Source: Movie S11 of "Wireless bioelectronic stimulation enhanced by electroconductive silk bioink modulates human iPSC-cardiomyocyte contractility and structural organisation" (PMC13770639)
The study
The authors make printable, electrically conductive hydrogels from silk fibroin and PEDOT:PSS, seed human iPSC-derived cardiomyocytes on their surface, and test hydrogel formulation and wireless electrical stimulation (WES).

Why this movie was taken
It is one of four live calcium recordings (two hydrogels, each with or without WES). Here the cells sit on SF6PP12 (6 wt% silk, 0.12 wt% PEDOT:PSS) and received WES from day 3 to day 8: a 10 kHz signal in 5 ms bursts, repeated at 2 Hz, from a copper electrode under the dish. Imaging was on day 8. Green is Cal-520 AM, a dye that brightens when intracellular calcium rises. Single panel, widefield (epifluorescence) microscope. No clock or scale bar is printed, and the frame interval is not stated; many frames are duplicates. It is not stated whether stimulation was on during filming. The "VEED" logo is a video-editor watermark.

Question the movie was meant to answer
Does the calcium signal change over time in these cells, where, and how do different regions compare in timing?

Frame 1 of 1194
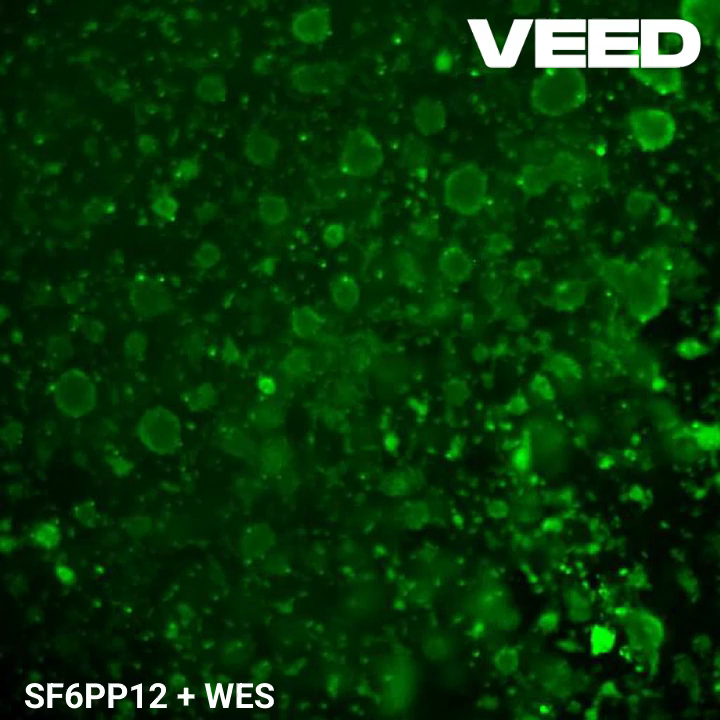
These human iPSC-derived cardiomyocytes sit on a soft silk fibroin gel made conductive by PEDOT:PSS, after five days of wireless stimulation. In a working cardiomyocyte, depolarisation opens L-type calcium channels, and the entering calcium triggers further release from the sarcoplasmic reticulum through ryanodine receptors. SERCA and the sodium-calcium exchanger then clear it, so each beat gives a fast rise and slower decay in Cal-520 signal. Where gap junctions join cells, beats spread and neighbours fire nearly together; isolated cells or clusters keep their own rhythm. The recording will test whether these cells produce such transients and whether regions share timing.

At this moment most of the culture carries a dim Cal-520 signal, compatible with resting calcium, though one frame cannot separate rest from part of a transient. The cells do not form an obvious continuous, elongated sheet: many bodies are rounded, some with brighter rims, among small puncta that are probably fragments, blebs or trapped dye. Blurred bodies suggest cells at several depths on an uneven gel. A few compact bodies are far brighter, notably one beside a larger curved cell or cluster; they may be calcium-overloaded, dying or simply dye-rich, since Cal-520 is not ratiometric. Only change over time will identify active cells.

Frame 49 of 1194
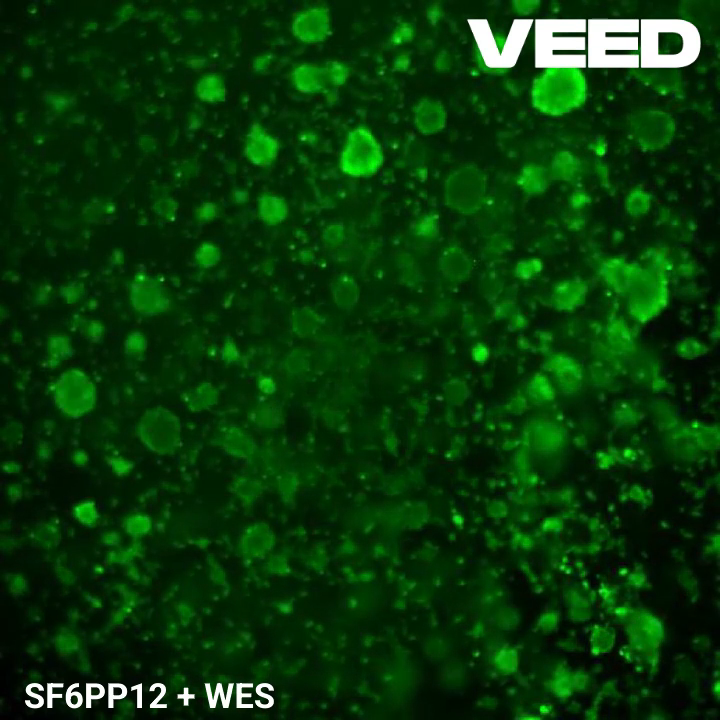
The cells are alive and cycling calcium, but not all together: they fire in staggered groups. A small round cell near the top and a patch of cells in the lower middle brighten first, then fade over a longer stretch; a cell near the upper right margin fires as they decline. Then two large upper bodies light up, followed by many others across the upper, left and right parts of the culture. The fast rise and slower fall fit release from the sarcoplasmic reticulum, then clearance by SERCA and the sodium-calcium exchanger.

The late recruitment hints at shared timing, through gap junctions or a common stimulus, but separate rhythms could overlap by chance. Some large bodies stay dim throughout, so they are uncoupled, quiescent or between beats.

One correction: the very bright compact body at lower right fades to a dim outline, so it was probably mid-transient rather than overloaded or merely dye-rich.

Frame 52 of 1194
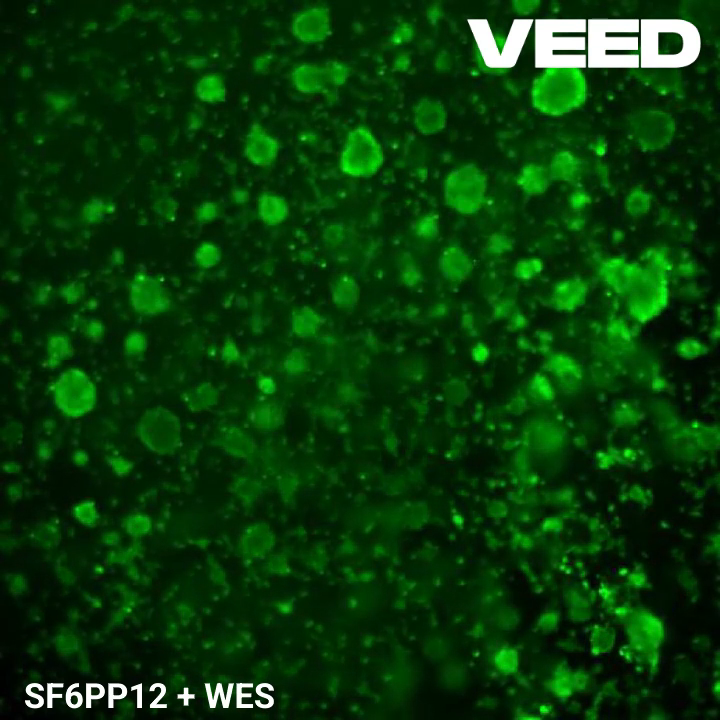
A further group of cells now joins the active set in a short sequence. The large round body in the upper middle begins its calcium rise first among these, with a smaller neighbour below it only just starting, and a small cell beside them is already high in calcium. One recorded frame later the first two are brighter, and several bodies running from there toward the centre of the culture have risen too, along with a small one at upper left. These bodies had been dim outlines, so they were loaded with Cal-520 and excitable, simply between transients.

The order suggests excitation passing from cell to cell, possibly starting from the small early cell and probably running through out-of-focus cells, since the bright bodies do not visibly touch. Similar intrinsic rhythms could also produce it, and the stagger argues against one stimulus triggering every cell at the same instant.

The two large upper bodies remain bright, so their slower calcium clearance overlaps the newcomers' rise. Large bodies at upper right and left of centre still do not respond, and the lower middle patch stays dim after its earlier transient.

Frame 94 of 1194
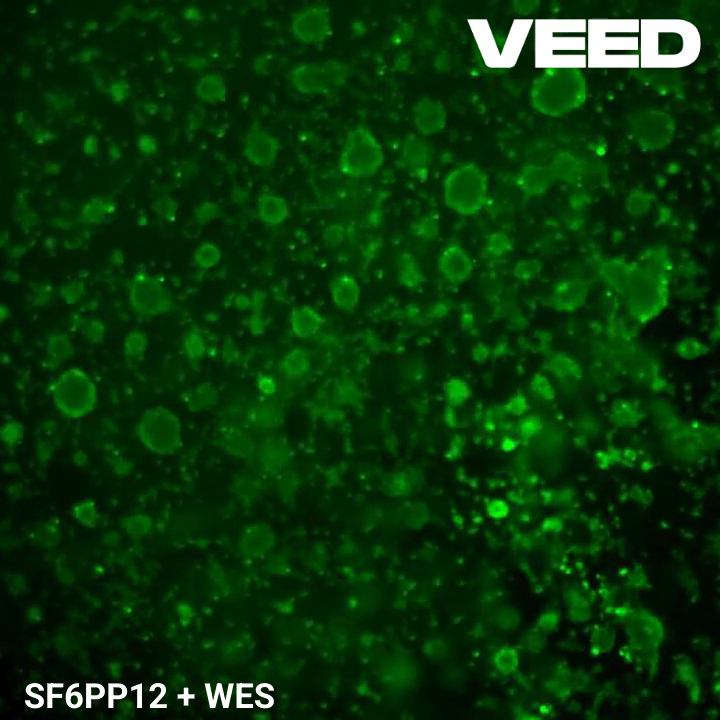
Activity passes to small cells at lower right while the upper cells and the round upper-middle body clear their calcium. The upper bodies and the large irregular cluster at the right peak early in the interval, then fade together over about three times as long as they took to rise, consistent with reuptake by SERCA and extrusion by the exchanger. Many end as dim bodies with brighter rims, so that look probably marks near-resting calcium with dye remaining at the edge.

Below the cluster, small bodies brighten one after another, and a round cell further down fires in the same stretch, peaking as the upper cells decline. The sequence looks like slow or delayed spread, but a single pass cannot separate that from cells pacing themselves at different times, and the round cell further down rises about as early as the last of the small bodies rather than clearly after them. One body at the upper left of this group stays dim until the last frame, after its neighbours have fired, so its coupling is weak or its rhythm is its own. A cell near the lower right margin also brightens late.

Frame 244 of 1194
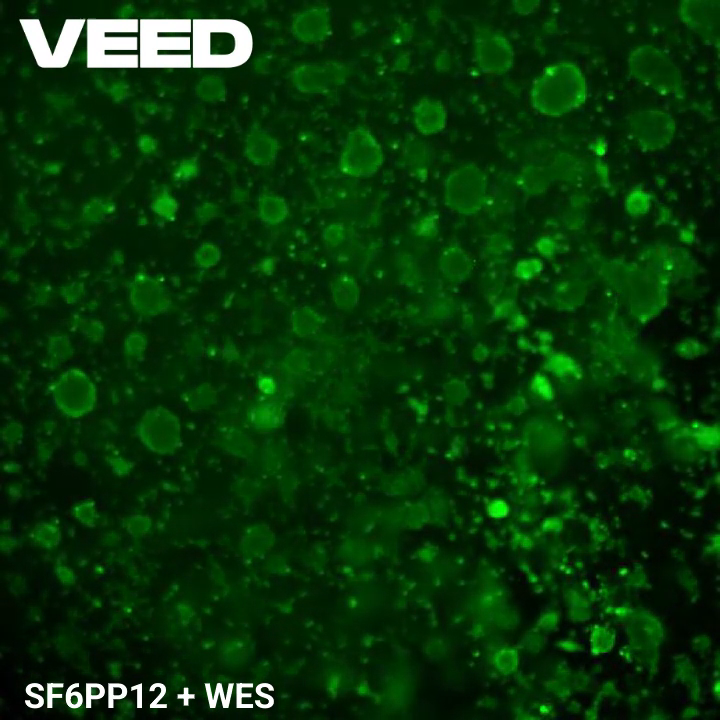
The culture behaves as several semi-independent pacemaking groups rather than as one coupled tissue. Cells near the right margin and a patch left of the lower centre are high in calcium first. The round upper-middle body and the small bodies running toward the centre then rise together, and the irregular right-hand cluster follows about ten frames later.

As these clear their calcium, a round cell at the top fires, then within a few frames the bodies just beneath it and the two large upper bodies, then smaller bodies in line toward the left-hand body, which rises about 11 frames after the large ones. The same order and delay occurred on their previous beat, so this is probably conduction from a pacemaker near the top through sparse gap junctions. The top cell also fired once in between, about 60 frames after that beat, and the others did not follow; they were perhaps still refractory.

Between groups the order is not fixed: the large upper bodies led the upper-middle body before and now trail it. That argues against one wave crossing the culture and favours separate rhythms drifting against each other.

By the end, a right-margin cell and a small two-lobed cell left of the cluster have fired again, so these transients repeat. The upper-right bodies, dim until now, do fire, but a large body left of centre stays dim.

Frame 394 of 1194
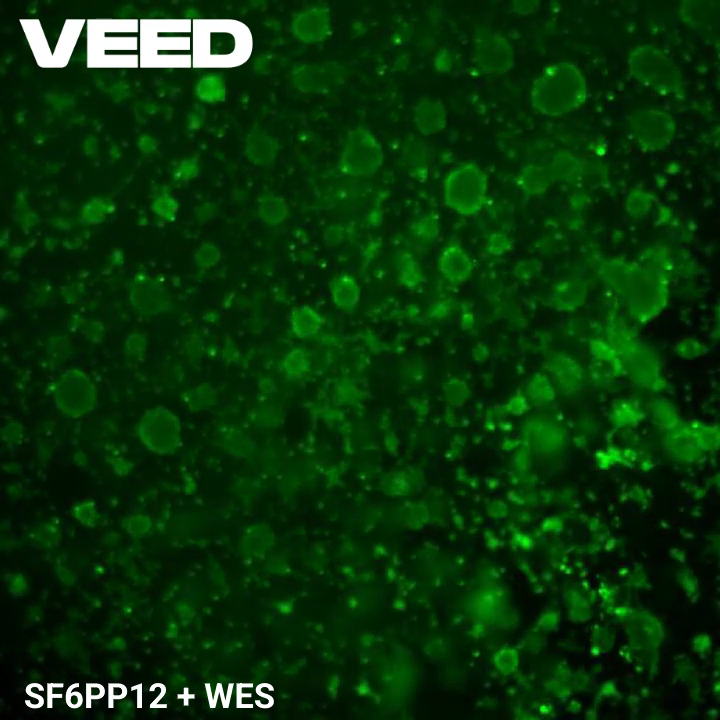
A premature beat now travels slowly through the upper cells, which fits conduction better than separate pacemakers. The top cell again leads the large upper bodies, only about 80 frames after their last beat, and excitation takes about 23 frames to go on to the left-hand body instead of about 11. When the top cell fires some 70 frames later, the others do not follow, probably because they are still refractory.

At the right margin, two blurred, touching bodies load with calcium and the irregular cluster beside them fires some 18 frames later. However, a small two-lobed cell left of the cluster rises almost with the margin, and before the cluster's previous beat it led by a similar delay while the margin stayed dim. It is the better candidate for a trigger, though independent timing remains possible.

The round upper-middle body and the small bodies running toward the centre fire together twice, with recovery between, so they probably form a stable coupled unit. A small cell beside the round body rises 7 to 10 frames earlier each time, as before, and probably paces it. The cluster stays dim during the unit's first beat and leads the second, so it lies outside this unit.

The large body left of centre still shows no transient.

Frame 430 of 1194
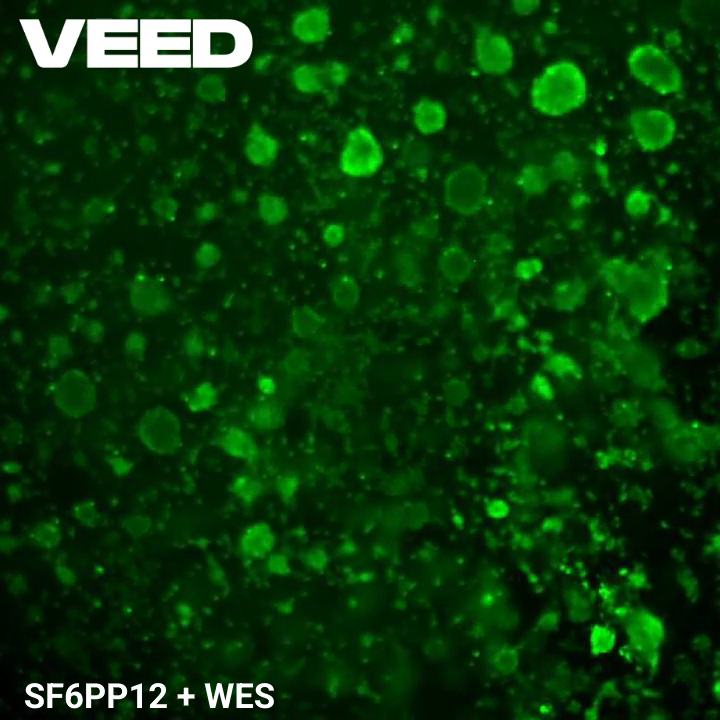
The cells that sat out the last beat now take their turn, while the coupled unit in the middle clears its calcium. A small round cell at lower right fires first, then the upper-right bodies, the compact lower-right body and the patch left of the lower centre. The top cell then fires and, within a few frames, the bodies beneath it and the two large upper bodies follow, so the network below it has recovered from the beat it missed. The round upper-middle body stays dim despite active neighbours, probably because it is uncoupled from them or still refractory.

The curved cell beside the compact body brightens after it, but it has already fired several times without it, so the compact cell need not drive it. The irregular right-hand cluster begins to fire last, after the small two-lobed cell on its left and the upper cells of the row below it, while its blurred neighbours at the margin have long since dimmed. That repeats the lead of the two-lobed cell and weakens the case for conduction from the margin, although the upper network also fires just before the cluster. Two large lower-left bodies remain dim throughout.

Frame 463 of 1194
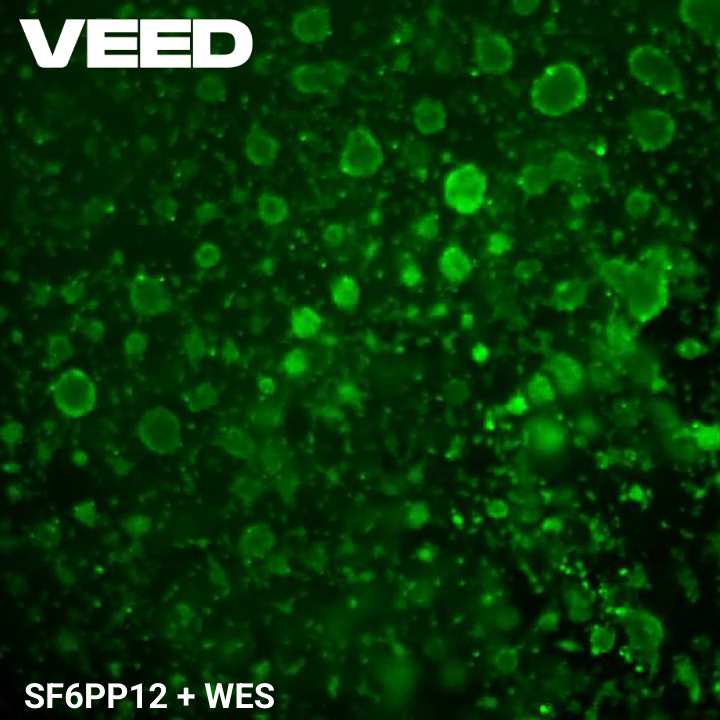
The round upper-middle body and its string of small cells fire again on their own schedule, after their neighbours' beat. The left-hand body, the irregular cluster and the pair nearest the round body load with calcium first, while the large upper bodies are reaching their peak and starting to decline. The round body stays dim through all of this, then rises steeply together with several small bodies toward the centre. That supports a coupled unit with little or no connection to that pair or to the upper network.

Two small cells near this string brighten before the round body. One, lying beside it, leads by about 11 frames and has led every earlier beat by a similar delay, so it probably paces the unit through a weak junction; the other has not kept a fixed lead and may beat independently.

As the cluster slowly clears calcium, small bodies at the lower part of the row and a cell at the right margin fire. The row's upper cells had already fired before the cluster, so the row does not act as a single follower of it.

Of the two dim lower-left bodies, the outer one, the left-hand body, was only late; the inner one still shows no transient.

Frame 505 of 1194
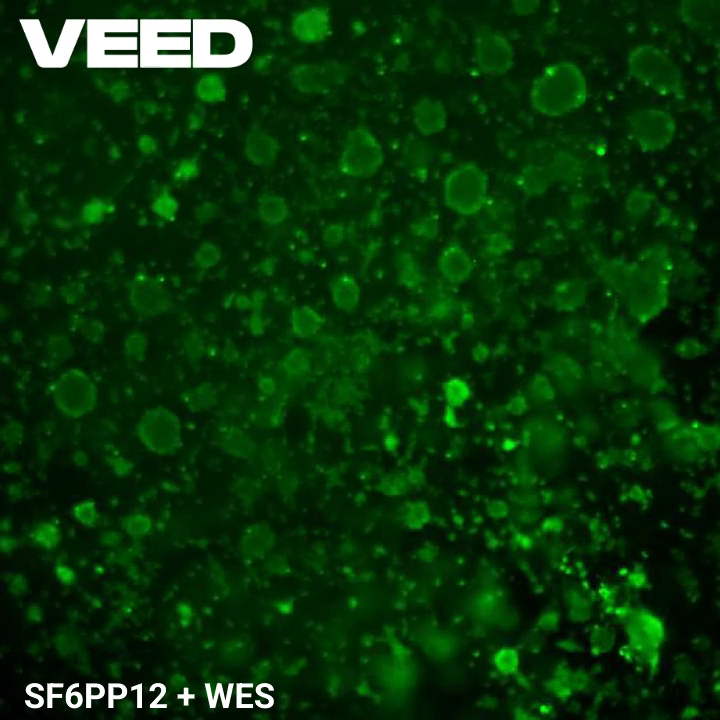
The middle unit recovers while small cells that had sat out its beat take their turn. The round upper-middle body and its string clear calcium together, fading gradually to dim rims, as do the cells below the irregular cluster. During that decline, a small cell in the lower middle and a few at lower left fire.

A round cell between the string and the row below the cluster stays dark through both neighbours' beats, then rises abruptly with the tail-like process beneath it. It is probably uncoupled from both, while the process is either part of the cell or tightly joined to it. A small upper-left cell fires at about the same time, followed by several nearby and one at the top; this could be local spread or similar rhythms.

At lower right, the curved cell fires with a small body just above it while its compact neighbour stays dim. The two that fire together have done so on every beat so far and are probably coupled; the compact cell keeps its own, slower rhythm. The large inner lower-left body still shows no transient.

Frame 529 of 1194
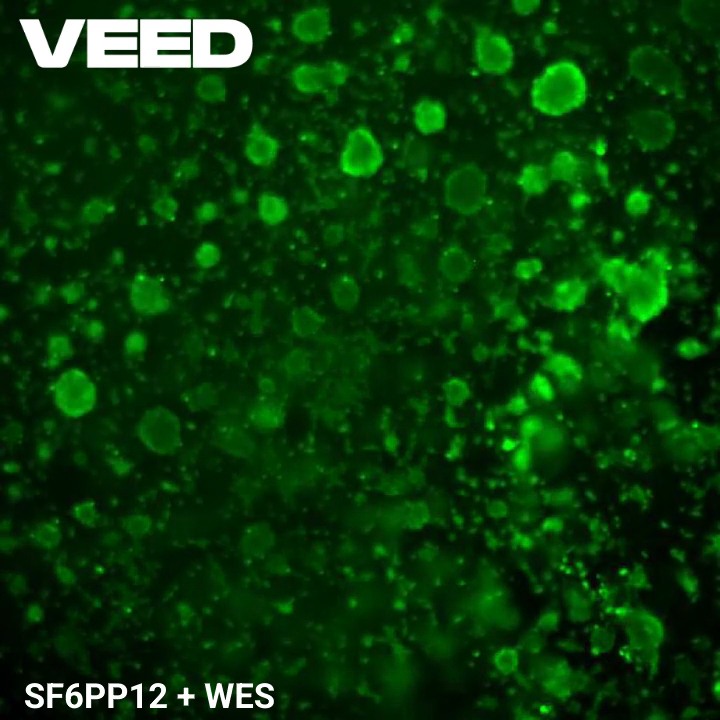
An upper conducting network now stands out from the middle unit. While the tailed cell and the lower-right cells clear calcium, the two large upper bodies rise steeply, a few frames after the cell at the top, as on their earlier beats. Smaller cells below and to their left follow in turn, ending at the large left-hand body. This fixed order, beat after beat, fits slow conduction through sparse gap junctions.

On the other side, a small round cell and then the pair beside the round body and the irregular cluster join about ten frames after the network. The cluster followed the network by a similar delay on its previous beat but not on the two before that, so any link to it is intermittent.

The round upper-middle body and its string stay dim amid this activity. They recovered only recently and may be refractory, but their repeated absence favours isolation from this network.

The row below the cluster is not one follower either. Its upper cells and the small two-lobed cell left of the cluster rise just before the cluster, as they did last time, whereas cells at its lower end now also fire early, having not fired last time. The ends therefore probably keep different rhythms. The inner lower-left body and the upper-right pair remain dim.

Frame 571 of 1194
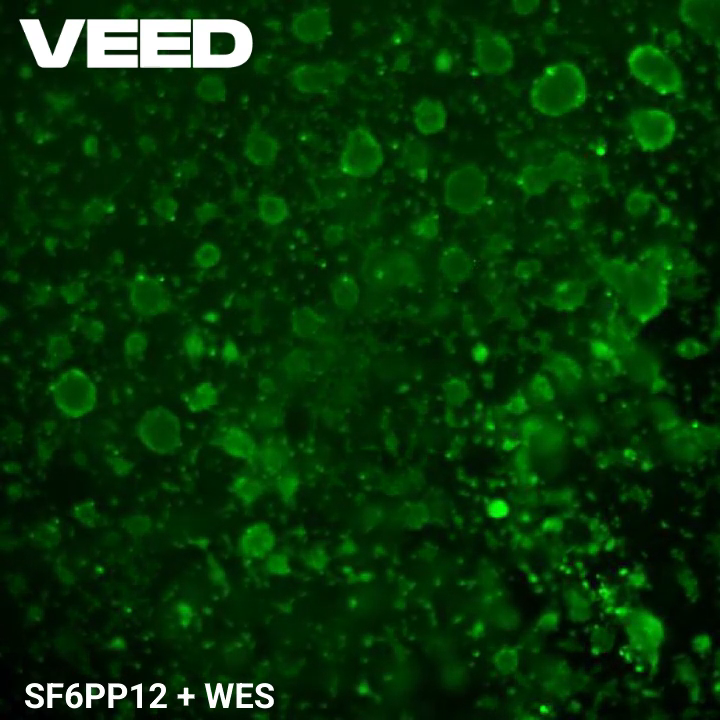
The culture hands over from the upper network to cells on slower or offset rhythms. The large upper bodies, left-hand body, irregular cluster and row cells below it gradually clear calcium together. Meanwhile the upper-right pair rises steeply within the same short step, so these two are probably coupled through a process or out-of-focus cells. They fired before the large upper bodies last time but after them now, which suggests their own, longer cycle rather than a place in that network.

The small cell that usually leads the round upper-middle body also fires, but this time the round body and its string stay dim. Their last beat was only about 85 frames ago, so they may be refractory, or the weak junction may have failed.

The patch left of the lower centre and the round cell below it fire soon after the upper-right pair, again behind it. With little intervening activity, similar periods explain this better than conduction. Small cells above the patch fire later, perhaps by local spread.

A small round cell in the lower middle then brightens sharply. The curved lower-right cell fires again while its compact neighbour stays dim. The inner lower-left body shows no transient.

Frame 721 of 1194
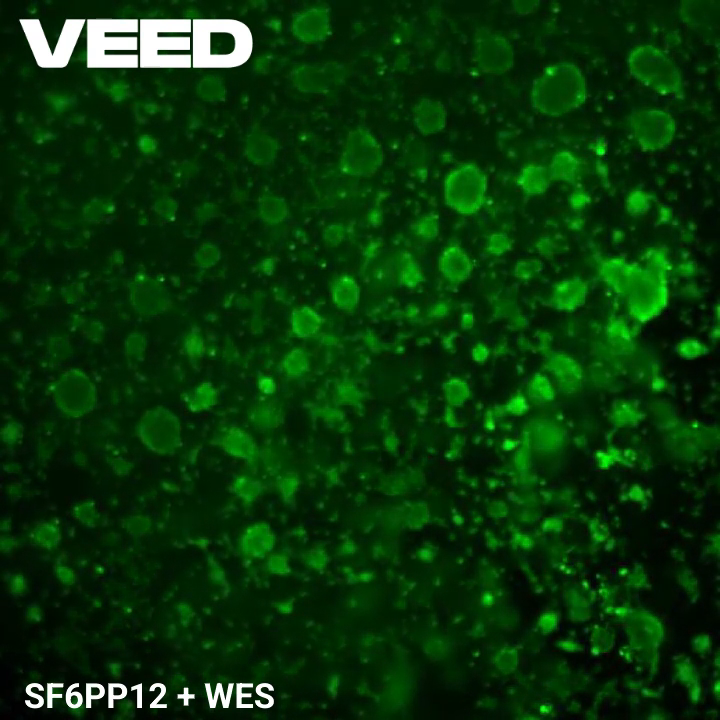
The middle unit beats twice here, with the upper network's beat between, so the two probably run at similar periods but out of phase. This time the unit's excitation starts from the other end: string cells toward the centre rise one to two frames before the round upper-middle body, and the small cell that led earlier beats rises with them instead of ahead. Conduction along the unit can therefore run either way, with a second site taking over once the usual leader has fired out of step.

The upper network follows the top cell once, then ignores its next beat about 50 frames later, again as if refractory. The irregular cluster stays dim through the network's beat and fires much later, with the pair beside the round body and about 16 frames after the small two-lobed cell. It probably receives from more than one neighbour, unreliably.

In the row below the cluster, one lower-end cell fires by itself, well before the upper cells and then the middle cells. The row therefore looks like several cells on different rhythms rather than one strand. At lower right, the compact and curved cells again peak separately, and a small body beside them has one transient that takes far longer to clear than any beat here. The inner lower-left body remains flat.

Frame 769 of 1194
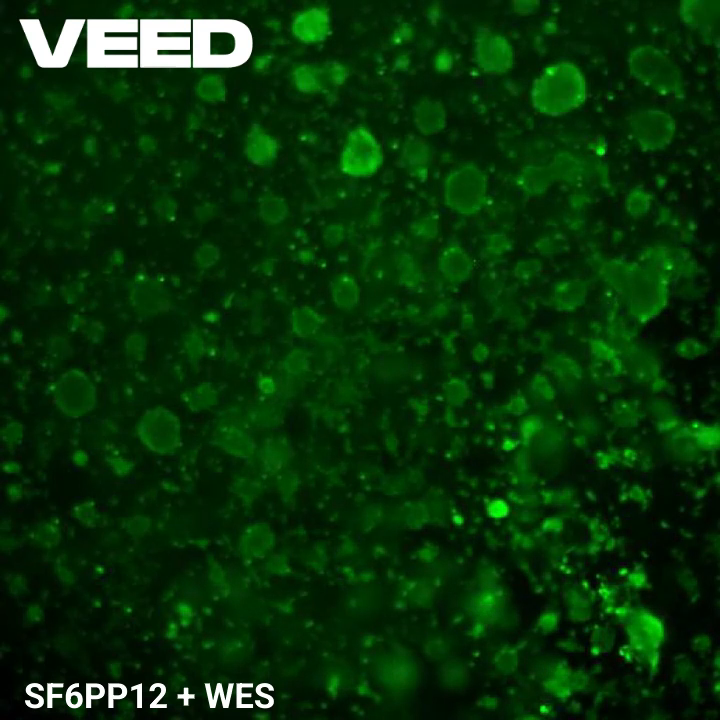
The middle unit and irregular cluster return toward resting calcium, and the upper network then takes its turn. The round upper-middle body, its string, the cluster and the row below fade together over most of the interval. The cell at the top then fires, and a few frames later the two large upper bodies and several smaller neighbours go from dim to bright within the last sampled steps. This again separates fast calcium release from slower clearance and puts the network's beat after its usual leader. The left-hand body has not followed the upper bodies yet, which is compatible with its usual delay.

In the quiet gap, a small upper-left cell and a patch just beneath the fading cluster fire at almost the same moment. They are far apart, so coincidence is likely, and the patch has also fired before without the cluster. A small round lower-middle cell rises next, then the curved lower-right cell, while its compact neighbour stays dim. The curved cell fired after the upper network before, but leads it now, so their timing is probably not linked. A blurred cell at the right margin also brightens at the end; the large chain there stays dim.

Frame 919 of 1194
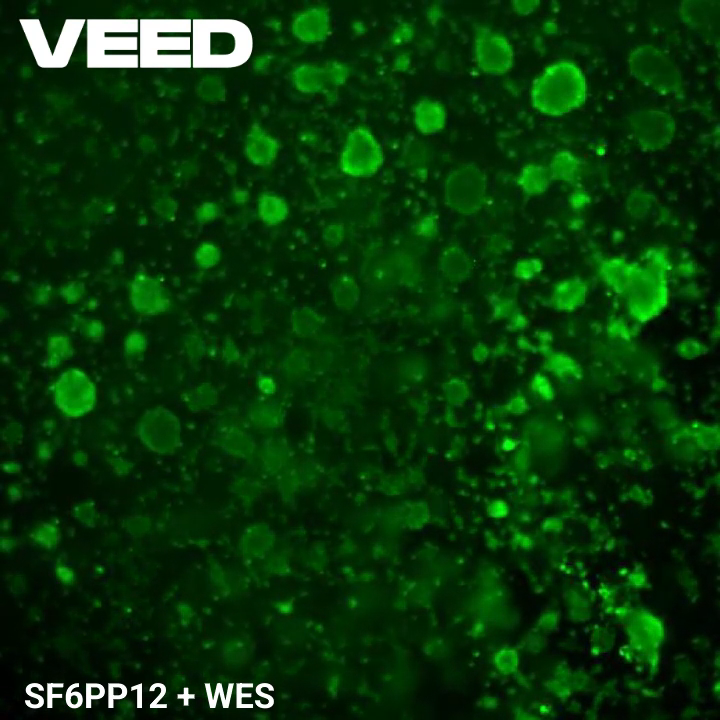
The culture completes one full beat cycle and begins another, with its groups firing in turn. The large upper bodies, left-hand body, irregular cluster and the pair beside the round body share a calcium transient and clear it together. The string and the round upper-middle body then rise, the string again a step or two ahead, followed by the upper-right pair as the string fades, and then the tailed cell with its process. The upper network and cluster fire together again at the end, leaving the round body dim. On this last beat the network's excitation begins beside the larger, right-hand upper body rather than at the top cell, which had fired once in between without being followed.

The cluster joins the network on both beats after missing the one before, which fits a link that fails on some beats. On the second, the cluster fires shortly before the small two-lobed cell beside it, only about 38 frames after that cell's own last beat, so activity there can probably also pass from cluster to small cell. The row below is already bright before the cluster's second beat, so its cells pace themselves. The curved lower-right cell fires after its compact neighbour, then again alone, which supports separate rhythms. The inner lower-left body stays dim.

